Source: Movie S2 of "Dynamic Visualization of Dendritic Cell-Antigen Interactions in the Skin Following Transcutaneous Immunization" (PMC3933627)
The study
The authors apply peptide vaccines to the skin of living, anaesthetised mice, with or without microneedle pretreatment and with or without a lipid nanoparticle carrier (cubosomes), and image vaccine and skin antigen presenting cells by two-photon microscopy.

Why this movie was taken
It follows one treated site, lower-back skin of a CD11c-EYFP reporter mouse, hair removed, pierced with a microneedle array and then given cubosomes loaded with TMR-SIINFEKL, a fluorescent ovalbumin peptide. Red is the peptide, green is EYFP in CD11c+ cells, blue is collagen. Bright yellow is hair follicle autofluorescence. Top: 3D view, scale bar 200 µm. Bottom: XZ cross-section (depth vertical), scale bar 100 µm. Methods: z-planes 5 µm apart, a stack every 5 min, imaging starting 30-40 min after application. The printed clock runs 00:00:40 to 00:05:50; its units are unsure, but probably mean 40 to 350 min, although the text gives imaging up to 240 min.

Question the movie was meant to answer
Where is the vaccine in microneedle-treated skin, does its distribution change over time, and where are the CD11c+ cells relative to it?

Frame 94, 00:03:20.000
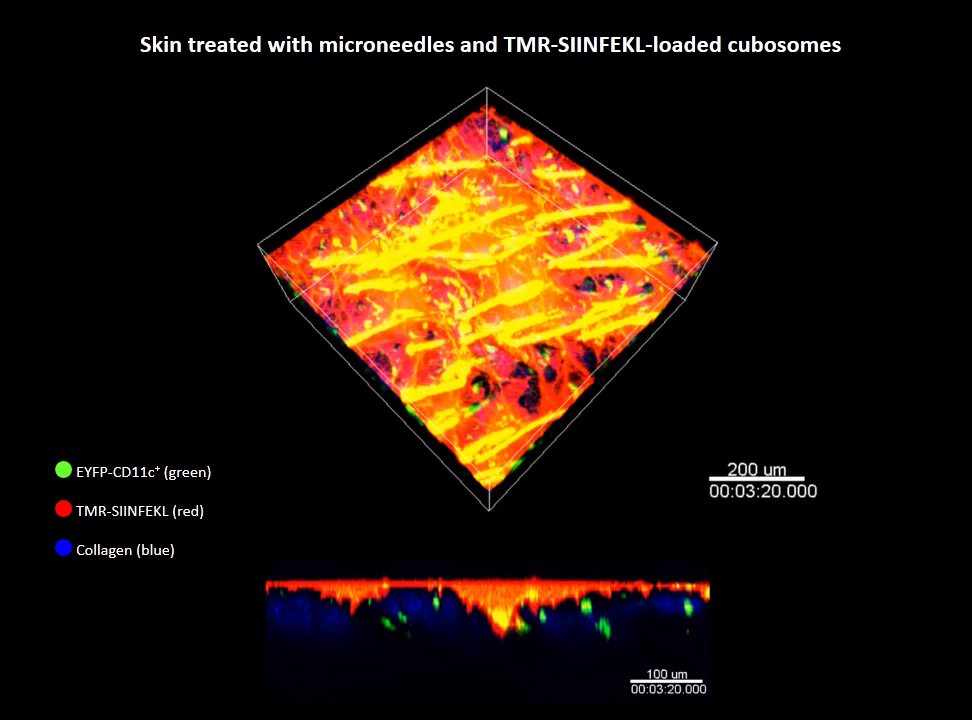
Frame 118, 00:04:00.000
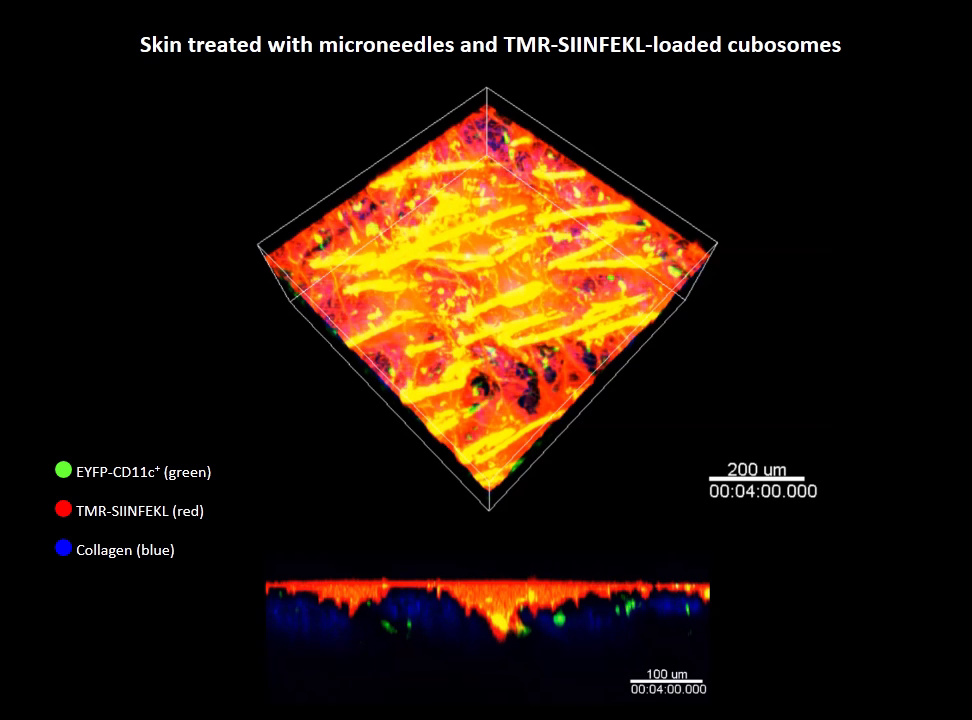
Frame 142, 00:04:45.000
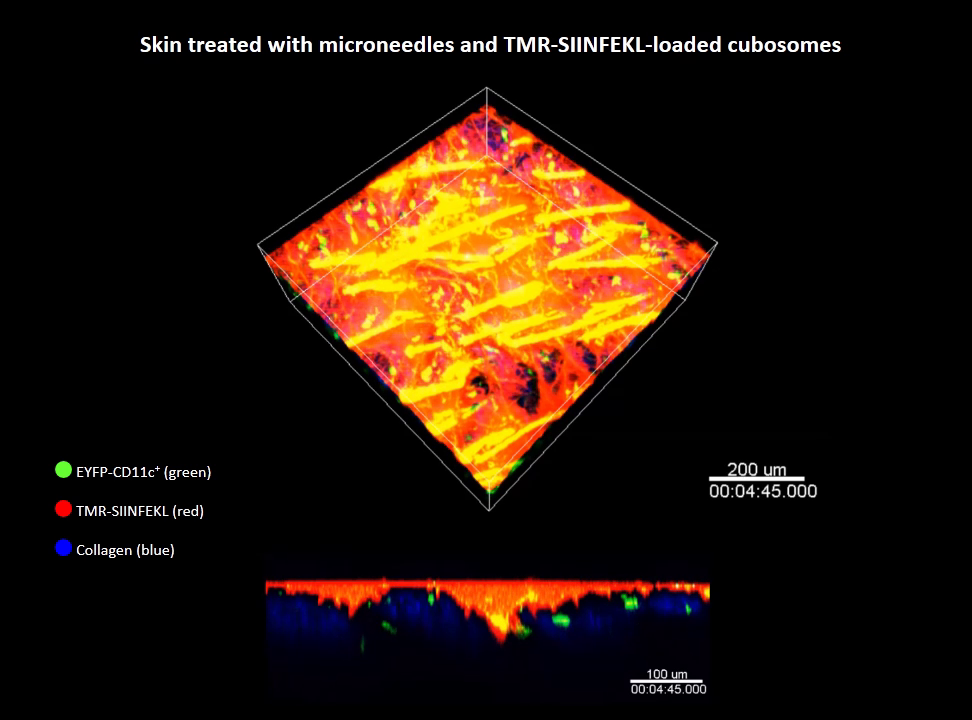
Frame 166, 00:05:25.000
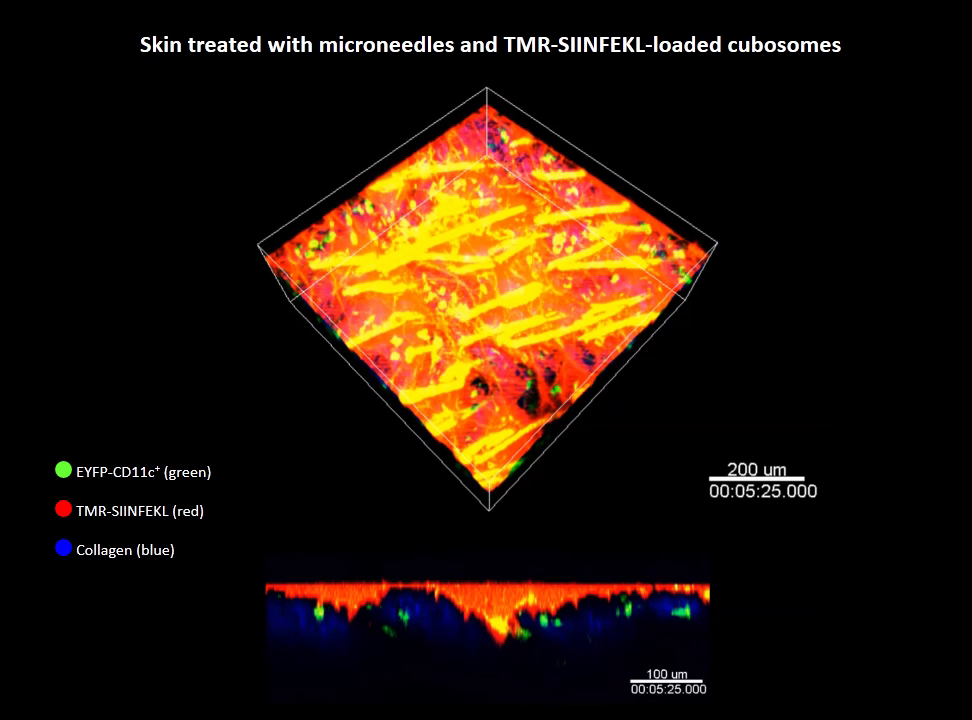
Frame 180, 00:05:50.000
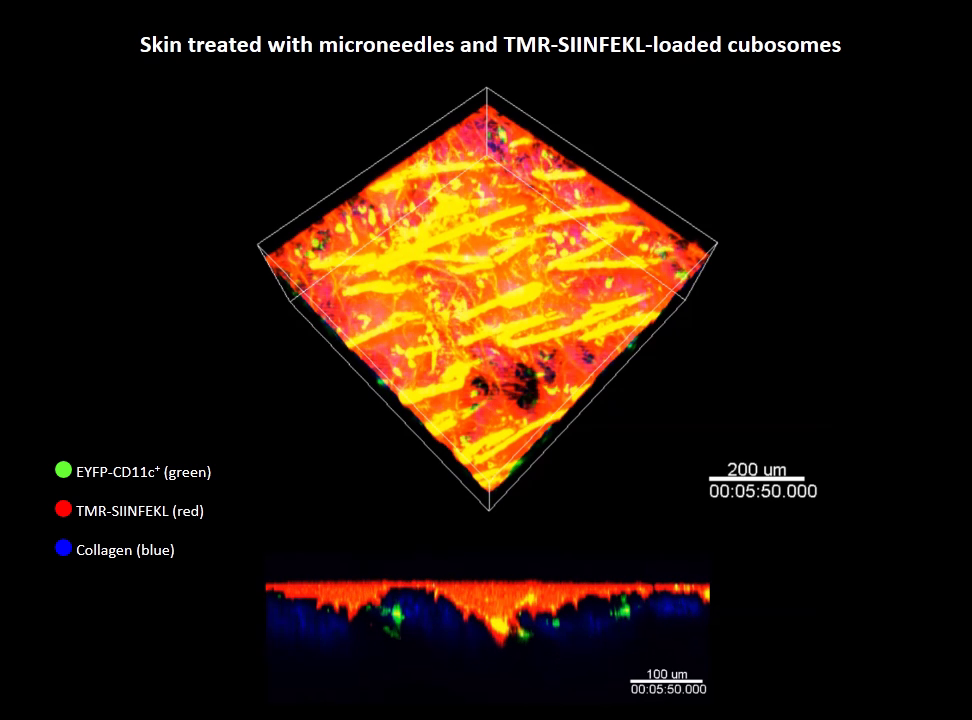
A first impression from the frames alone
The large peptide-poor window enlarges and darkens late, with a ragged radial edge. Seen: this window looks fairly steady through about 00:05:10, then broadens and darkens by 00:05:25-00:05:50, ending almost black with radial spikes, while the rest of the film is at a plateau. Fan-like streaks already lie beside it earlier. The notes called the windows persistent and did not describe this late reversal. The loss of collagen signal together with peptide argues against a simple clear view onto dermis. Inference: an air pocket or drying front may be spreading, which would break optical coupling; alternatively the film is retracting from oily skin, or the skin is sinking there and leaving a shadowed void. A late drying event would matter for reading both delivery and cell visibility.

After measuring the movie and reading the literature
Dark patch in vaccine layer grows slightly late
One dark patch in the red vaccine layer over pierced mouse skin becomes about 30% larger and nearly black near the end of the film; on one side only the vaccine layer fades, because an immune cell there stays bright, but why the middle goes black cannot be told from this film.

The cause of the late dark patch cannot be settled from this movie: no cross-section demonstrably cuts it, there is no reflectance channel, and no other movie of the paper can test it.

The event itself is real but single. Of 35 peptide-poor patches in the field, only this one darkened late in both peptide and collagen beyond its own scatter, and every tile with a strong late loss lies in or beside it. Its red-poor area rose from 609 (SD 81) to about 790 pixels, and most late stacks stand 2 to 4 SD above shared flicker. Lateral drift is negligible. Still, the window was as large or larger in the first hour, so it partly re-opens, and frame 181 is only the movie looping.

Two details of the description need changing. Collagen was not steady until 05:10: at the core it slid from about 47 near 270 min to 31 at 315 and 4 at 350, starting well before the red edge moved. And the widening is two events: the lower-right film dimmed from 325 to 345 and was bright again at 350, while the radial spikes darken clearly only in the last stack.

The air or drying idea is tested in one place only. One CD11c+ cell beside the window kept its green signal (177 to 194) while red there fell about threefold and then returned. That points to loss of the peptide layer, not of optical contact, on that side. It is one cell. Against this, a fixed green spot on the rim faded by half in the last two stacks, and the left spikes lost all three colours at the end. The core after 330 min held no followed cell, so a coupling loss there remains open, at about 20%.

The most likely reading, at about 45%, is a local shift of peptide layer and skin relief under the glued slide. One neighbouring patch lost and regained both colours, and a second did so in red only. Dented skin visibly leaves black space at 40 min, and collagen deepens slowly in the cross-section, though not demonstrably at this window. Sinking is inference.

The paper's text and all eight figures do not mention the patch, and its stated imaging ends at 240 min. The nearest work opened, PMC7075281, shows microneedle dents flattening over hours in pig skin, a related but different result. This is probably a minor preparation effect. Its use is a caution: one patch near the field edge should not be read as delivery or clearance.

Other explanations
1. Air pocket or drying front breaking optical coupling: about 20%, raised from my first draft. For: in the final stack red, green and blue all fall at the left spikes and a fixed rim spot halves; core is almost black. Against: cell A stays bright in the dimmed lower-right area and that area recovers in the last stack; core collagen fades slowly from about 275 min. Not tested in the core after 330 min, because no cell lay there.
2. Peptide layer draining or retracting alone: about 15%. For: cell A. Against: does not explain collagen loss in the core or the fading rim spot.
3. Local tissue change (oedema, cell gathering, laser injury) displacing collagen: about 12%. For: collagen falls some 50 min before red; cells move at the rim. Against: green pixels in the window are not clearly raised (16 at 240, 14-28 at 310-345, 5 at 350); no injury marker.
4. Focus, z-sampling or display clipping alone: about 8%. For: shared flicker, correlations 0.47 and 0.59; red is often saturated. Against: 1 of 35 patches, smooth blue fall, residual z to 4.

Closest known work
Nearest opened: PMC7075281 (passages): microneedle plus nanoparticle in ex vivo pig skin, indentations shallower at 4 h and almost resealed at 24 h by OCT. Same: skin relief changes over hours after microneedles. Different: no live imaging, no patch darkening. 
PMC3933627 (opened): source; uneven film, patch not discussed. 
PMC7187339 (opened, passages): motion in intravital multiphoton imaging; cover-glass pressure limits large drift but not smaller shifts. Not this event. 
PMC5033459 (not opened): two-photon imaging of dorsal mouse skin. 
Left as new: only that one patch darkened late in one movie; no general finding. Searches for air or coupling loss found no match.

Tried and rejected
First crop missed the window; first script ran out of memory. Lateral drift rejected (0.1-0.2 px late). Repeated and loop frames removed. Global bleaching rejected as sole cause: whole-field blue 28-29 to 27 late while the core falls to 4-8. My first statement that cells 'in and beside' the patch stay bright was too wide: a tracker on (529,371) was following a fixed spot, and that spot fades at the end. My statement that reversible darkening is 'usual in this corner' rested on one patch; narrowed after a check. A check output was cut off, so the cell part was rerun.

